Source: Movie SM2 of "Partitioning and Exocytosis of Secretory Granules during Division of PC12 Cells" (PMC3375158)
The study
The authors use electron microscopy, immunofluorescence and live imaging to follow where secretory granules (hormone-storing organelles) are during division of PC12 cells, a rat neuroendocrine line, and test whether the granules can still be released on stimulation.

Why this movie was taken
To follow granules and microtubules together in one living cell during late stages of mitosis. The cell was co-transfected with EGFP-tubulin (green, microtubules, including those of the spindle) and hCgB-myc-DsRedExpress (red, a fluorescent secretory granule marker), in a population synchronised by thymidine block and release. No drug or stimulus is described during filming. Single merged two-colour panel; wide-field fluorescence, 100x/1.4 NA objective. 300 frames; the printed clock (hrs:min:sec, msec) runs from 0:00:00 to 0:09:58, so about 2 s apart. No scale bar is visible in the frames shown.

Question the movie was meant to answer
How are secretory granules distributed and how do they move, relative to the microtubules, as the cell goes through late mitosis?

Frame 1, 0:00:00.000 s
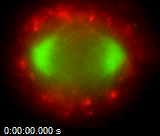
A PC12 cell, a neuroendocrine cell that stores hormone in dense-core secretory granules, is dividing, and it must share out both its chromosomes and its granules. In interphase, kinesin and dynein carry such granules along microtubules toward and away from the cell periphery, where cortical actin helps hold them near the plasma membrane until a calcium rise triggers release. At mitosis that network is dismantled and its tubulin goes into the spindle, so the granules lose most of their usual tracks. EGFP-tubulin reports the microtubules and hCgB-myc-DsRedExpress the granules, so the movie can test whether granules ride the spindle, are excluded from it, or are simply split with the cytoplasm.

The cell is probably in anaphase: tubulin is concentrated in two polar caps, with only weak signal across the wide region between them, as expected once kinetochore fibres have shortened. The chromosomes are unlabelled, so the stage is inferred. The cell is still round, with no cleavage furrow. Granule puncta, the larger ones perhaps clusters, lie in the peripheral cytoplasm around the whole spindle, beside both poles and at the equator, and few appear within it. The diffuse marker signal is probably out-of-focus granules, perhaps with some marker still in the secretory pathway.

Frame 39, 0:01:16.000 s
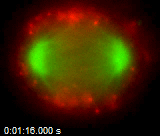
The spindle is now separating its poles, which supports the earlier anaphase call. The two tubulin caps move steadily apart, their centres ending roughly a sixth farther from each other. Each cap keeps about the same thickness, its inner and outer edges moving poleward together, so the gain is mainly pole separation (anaphase B); kinetochore-fibre shortening (anaphase A) is probably largely over, though the unlabelled chromosomes leave that open. In other animal cells, kinesins slide overlapping midzone microtubules apart while cortical dynein pulls on astral ones; this movie cannot tell which force dominates. Faint tubulin strands, present from the start, fan from the caps toward the equatorial cortex and arch across the midzone, but no dense bundle lies between the poles.

The granules do not follow the poles as a group. Most keep their neighbours in the peripheral cytoplasm, shifting only short distances, and several at the equator end slightly closer to the spindle. Cytoplasmic flow or early equatorial contraction could cause that, but no furrow is visible. A granule appearing beside one pole may simply have come into focus.

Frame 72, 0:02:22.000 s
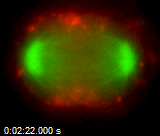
The cell is now starting cytokinesis while anaphase B continues. The tubulin caps move about another eighth farther apart, and the cell narrows slightly at its equator. Both equatorial margins move inward by a small amount, and one flattens late in the interval, probably an early furrow. In other animal cells, midzone and astral microtubules activate RhoA at the equatorial cortex, which assembles a contractile actin-myosin ring. Faint tubulin strands do fan from the caps toward the equatorial flanks, but RhoA and actin are not labelled here, and no dense midzone bundle is visible.

The granules move with their local cytoplasm. Equatorial clusters shift inward with the margin, which favours early contraction as the cause of the drift noted earlier. Granules beside the poles stay outside the caps and move outward, and some on the flanks shift poleward. This pattern fits cortical and cytoplasmic movement better than transport along the spindle. One peripheral granule near the equator fades, probably by leaving focus; exocytosis cannot be excluded.

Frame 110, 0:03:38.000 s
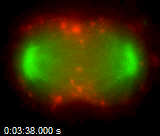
The cell is now in clear cytokinesis. Its equator ingresses, first and more deeply on one side, then with a shallower indentation opposite, so the equatorial narrowing noted earlier was the start of a furrow. An actomyosin ring probably drives it, though neither protein is labelled. The tubulin caps separate nearly another tenth, mostly in the first half of the interval, so anaphase B is probably slowing as the poles near the cortex. The caps also thin into crescents, probably curving around the unlabelled chromosome masses. Still no dense midzone bundle is visible.

Granules now appear in a loose line across the equatorial plane, between the poles where few were seen before. The furrow may be carrying them inward, or its contraction may be bringing granules above or below the spindle into focus; directed transport along midzone microtubules is not shown. Other granules stay on the furrow's two shoulders, consistent with passive partitioning to both daughters, and one cluster beside the furrow resolves into two. A flank granule drifts poleward, then fades, probably leaving focus.

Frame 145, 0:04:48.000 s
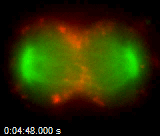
The cell is now constricting from both sides while its spindle has nearly stopped lengthening. The shallower indentation deepens to a clear notch, so the equator narrows by roughly a sixth to a fifth, whereas the tubulin caps separate only a few percent, which supports the slowing of anaphase B noted earlier. A tubulin-poor patch sharpens in the hollow of one cap, probably where the unlabelled chromosomes exclude microtubules. Several faint tubulin strands cross the equator. The clearest runs almost from cap to cap and bends inward around the deeper notch, so the furrow is probably gathering peripheral midzone microtubules, although they are not yet a compact central bundle.

Granules crowd into the narrowing equatorial cytoplasm. One cluster spreads inward along the advancing furrow, and the scattered equatorial puncta give way to a nearly continuous, uneven band across the division plane. Their inward movement with the furrow favours bulk carriage by cortex and cytoplasm, though focus changes contribute and midzone transport remains possible. Bright granules on the furrow shoulders barely move, so they seem already committed to one daughter, while those in the band are not.

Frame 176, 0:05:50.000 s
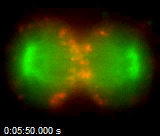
The cell keeps constricting while spindle elongation has essentially stopped. Both notches deepen, narrowing the equator by roughly a fifth to a quarter, but the tubulin caps barely separate, so the contractile ring is probably now doing most of the shape change. The caps stay crescent-shaped. Tubulin signal between them rises by about a fifth, at the equator as well as inside each future daughter, perhaps because the furrow packs midzone microtubules together or more cytoplasm enters the focal plane. Strands still cross the equator, the clearest one pinched inward by the deeper notch, but there is no compact midbody-like bundle.

Granules become more concentrated in the shrinking equatorial cytoplasm, where the uneven band brightens and resolves into distinct clusters. At the shallower of the two notches, one mass forks and a cluster separates toward the opposite daughter, so some granules in the band are beginning to be sorted to either side. Compression by the furrow explains the crowding simply; plus-end transport along midzone microtubules could add to it, and sharper focus probably exaggerates it. Shoulder granules largely stay put, one cluster stretching along the furrow wall, which argues against wholesale transport to the midzone. A granule beside one pole fades, through focus loss or possibly exocytosis.

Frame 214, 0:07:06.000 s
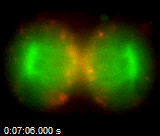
The cell is now splitting its equatorial granules between the daughters as the furrow closes to an apparent neck about half a daughter's width. Over roughly the first 40 s, the band opens down the middle into two columns, one along each daughter's inner face, and a central cluster joins one of them. The columns then stay apart while their puncta blur and dim, probably partly through focus loss. Leaving the midplane weakens the idea of net plus-end transport into the midzone. The closing ring probably squeezes cytoplasm and granules into both daughters. In one daughter, though, granules line up for almost a minute in a thin row pointing from the column toward the pole, then merge back with the column, so some may lie along microtubules. Marker haze remains in the neck, so complete clearance is not shown. Shoulder granules stay in their own daughters.

The tubulin strands that crossed the equator are interrupted by a thin tubulin-poor gap at the division plane by about 6:40. The membranes closing above and below could produce it, with any remaining bridge out of focus; no midbody bundle is resolved. The caps draw slightly closer together, so anaphase B is over and the daughters may be relaxing or rounding up. Tubulin inside both daughters rises about another tenth, perhaps from regrowing microtubules.

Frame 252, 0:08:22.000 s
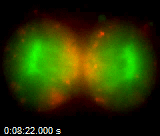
The daughters are now rounding up on either side of the neck, while the granules beside it settle deeper into each cell. Their inner faces become more convex, and the tubulin caps draw another few percent closer together, with one tilting, which fits relaxation after anaphase B. Tubulin inside the daughters rises only a few percent and then levels off, so microtubule regrowth remains unproven. Tubulin at the division plane instead declines by nearly a tenth, and no midbody bundle is visible in the neck.

The two granule columns lose most of their puncta and broaden into marker-rich zones behind each inner face. Granules are probably dispersing into newly available cytoplasm or leaving focus, not being released en masse, because the marker signal there persists; its late jump lifts the whole cell at once, so it reports illumination or focus, not new granules. One bright granule drifts a short way from the neck into its daughter, another stays at the furrow wall, and a shoulder cluster spreads and shifts away from the furrow. This slow, mixed motion favours cytoplasmic redistribution over coordinated transport to the poles. Marker haze still spans the neck, but out-of-focus light prevents judging whether granules remain inside it.

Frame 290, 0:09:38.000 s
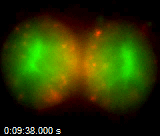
Constriction has paused while the daughters relax, and their granules stay sorted with little net transport. The tubulin caps draw a further few percent closer, and one loses its hollow to become a nearly straight bar. The microtubule arrays may be reorganising around the unlabelled chromosomes, but rotation of the daughter could look the same. The apparent neck does not narrow, tubulin at the division plane falls by a little over a tenth, and no midbody bundle is resolved, so abscission cannot be judged.

Granules re-emerge as separate puncta behind both inner faces, so at least part of their earlier disappearance was focus loss rather than release. One daughter's two shoulder clusters shift toward the cleft together with its cap, which fits whole-daughter movement better than granule transport. The bright granule near its neck barely moves, while a faint spot, rich in both markers, appears deeper inside, perhaps a granule beside microtubules. In the other daughter, a cluster beside the furrow stretches into a short chain, and more puncta become visible in the cytoplasm behind the cap. These may be granules spreading back toward the pole or coming into focus; none is seen travelling there from the neck. Both daughters thus retain granules, mostly outside the dense microtubule arrays.

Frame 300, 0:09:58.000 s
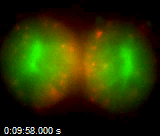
The two daughters barely change over these last 20 s, so the cell has settled into a late-cytokinesis state in which its granules stay where the furrow sorted them. The tubulin caps hold their shape and nearly their spacing, and the neck does not visibly narrow.

Granules only jitter locally. The bright granule near the neck stays in place, as does the spot rich in both markers deeper in that daughter, so that spot was not a passing flicker. Such confinement suggests crowded or tethered granules rather than motor-driven runs, though short runs could be missed at 2 s sampling. The furrow-side granules dim on one shoulder of each daughter, probably through slight focus drift or bleaching; isolated exocytosis cannot be excluded.

The movie therefore ends with granules in both daughters, many still near the cleft and few in the dense polar microtubules. This favours partitioning with cytoplasm and cortex over carriage by the spindle, but abscission is not shown.

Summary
PC12 cells must share out both chromosomes and hormone granules at division. Here the spindle separates its poles while most granules stay in the cytoplasm outside it. At 0:00 two EGFP-tubulin caps mark a probable anaphase spindle, surrounded by granules in the peripheral cytoplasm. The caps are nearly half again as far apart by 5:50, with most of that gain before 2:22, as expected of anaphase B. Slight equatorial narrowing begins by 2:22 and becomes a clear furrow by 3:38, probably driven by an unlabelled actomyosin ring. As the furrow closes, granules crowd into the equatorial cytoplasm and form an uneven band by 4:48–5:50, while a few tubulin strands still cross the equator. By 7:06 the band has split into two columns, one in each daughter, and a tubulin-poor gap interrupts the strands at the division plane; granules on the furrow shoulders stay on their own side. From 7:06 to 9:58 the caps draw closer, the daughters round up, the neck stops narrowing, and puncta persist in both. Abscission is not shown.

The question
The movie answers this partly. It shows distribution well: granules surround the spindle (0:00, 2:22), gather at the closing equator (5:50), then lie in both daughters, many beside the cleft and few in the dense polar tubulin (8:22, 9:58). They do not follow the poles as a group, which argues against carriage with the spindle poles and fits partitioning with cytoplasm and cortex.

It does not settle the mechanism of movement. Midzone microtubules are faint, sampling at 2 s could miss short motor-driven runs, and wide-field focus and brightness changes make granules appear and vanish. Equal inheritance cannot be counted from one focal plane of one cell.

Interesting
First, granules gather at the equator and then part (4:48–7:06), while those around the poles become sparser. The marker's equatorial brightness relative to the whole field rises roughly fourfold from 0:00 to 6:50, then falls by about a quarter. Cortical flow or squeezing by the furrow could do this, as could kinesin followed by dynein. In HeLa cells, mitochondria gather at the furrow and leave the poles by a process that needs microtubules but not actin (PMC3749163), so the pattern alone does not exclude transport. A row of granules pointing poleward (about 5:54–6:50) hints at some microtubule contact. I am fairly sure of the pattern but unsure of the cause. Fast volumetric tracking with labelled actin, plus acute dynein or myosin II inhibition and brief nocodazole, could separate these.

Second, the tubulin caps approach each other by roughly a tenth between 5:50 and 9:58. The daughters may be relaxing, or their microtubule arrays moving or rotating. The approach is clear, its meaning uncertain. Centrosome, chromosome and membrane markers imaged in three dimensions would test it.

Third, no compact midbody bundle is resolved; instead tubulin at the division plane falls by about a quarter between 6:30 and 9:58. In the study's longer two-colour movie (SM1), granules also gather and part, and a bright tubulin bridge becomes visible only about ten minutes after furrowing, later than this movie reaches. It may therefore form later here, or lie out of focus. I have low confidence that it is truly absent. Longer confocal imaging with a PRC1 or MKLP1 marker would show it.

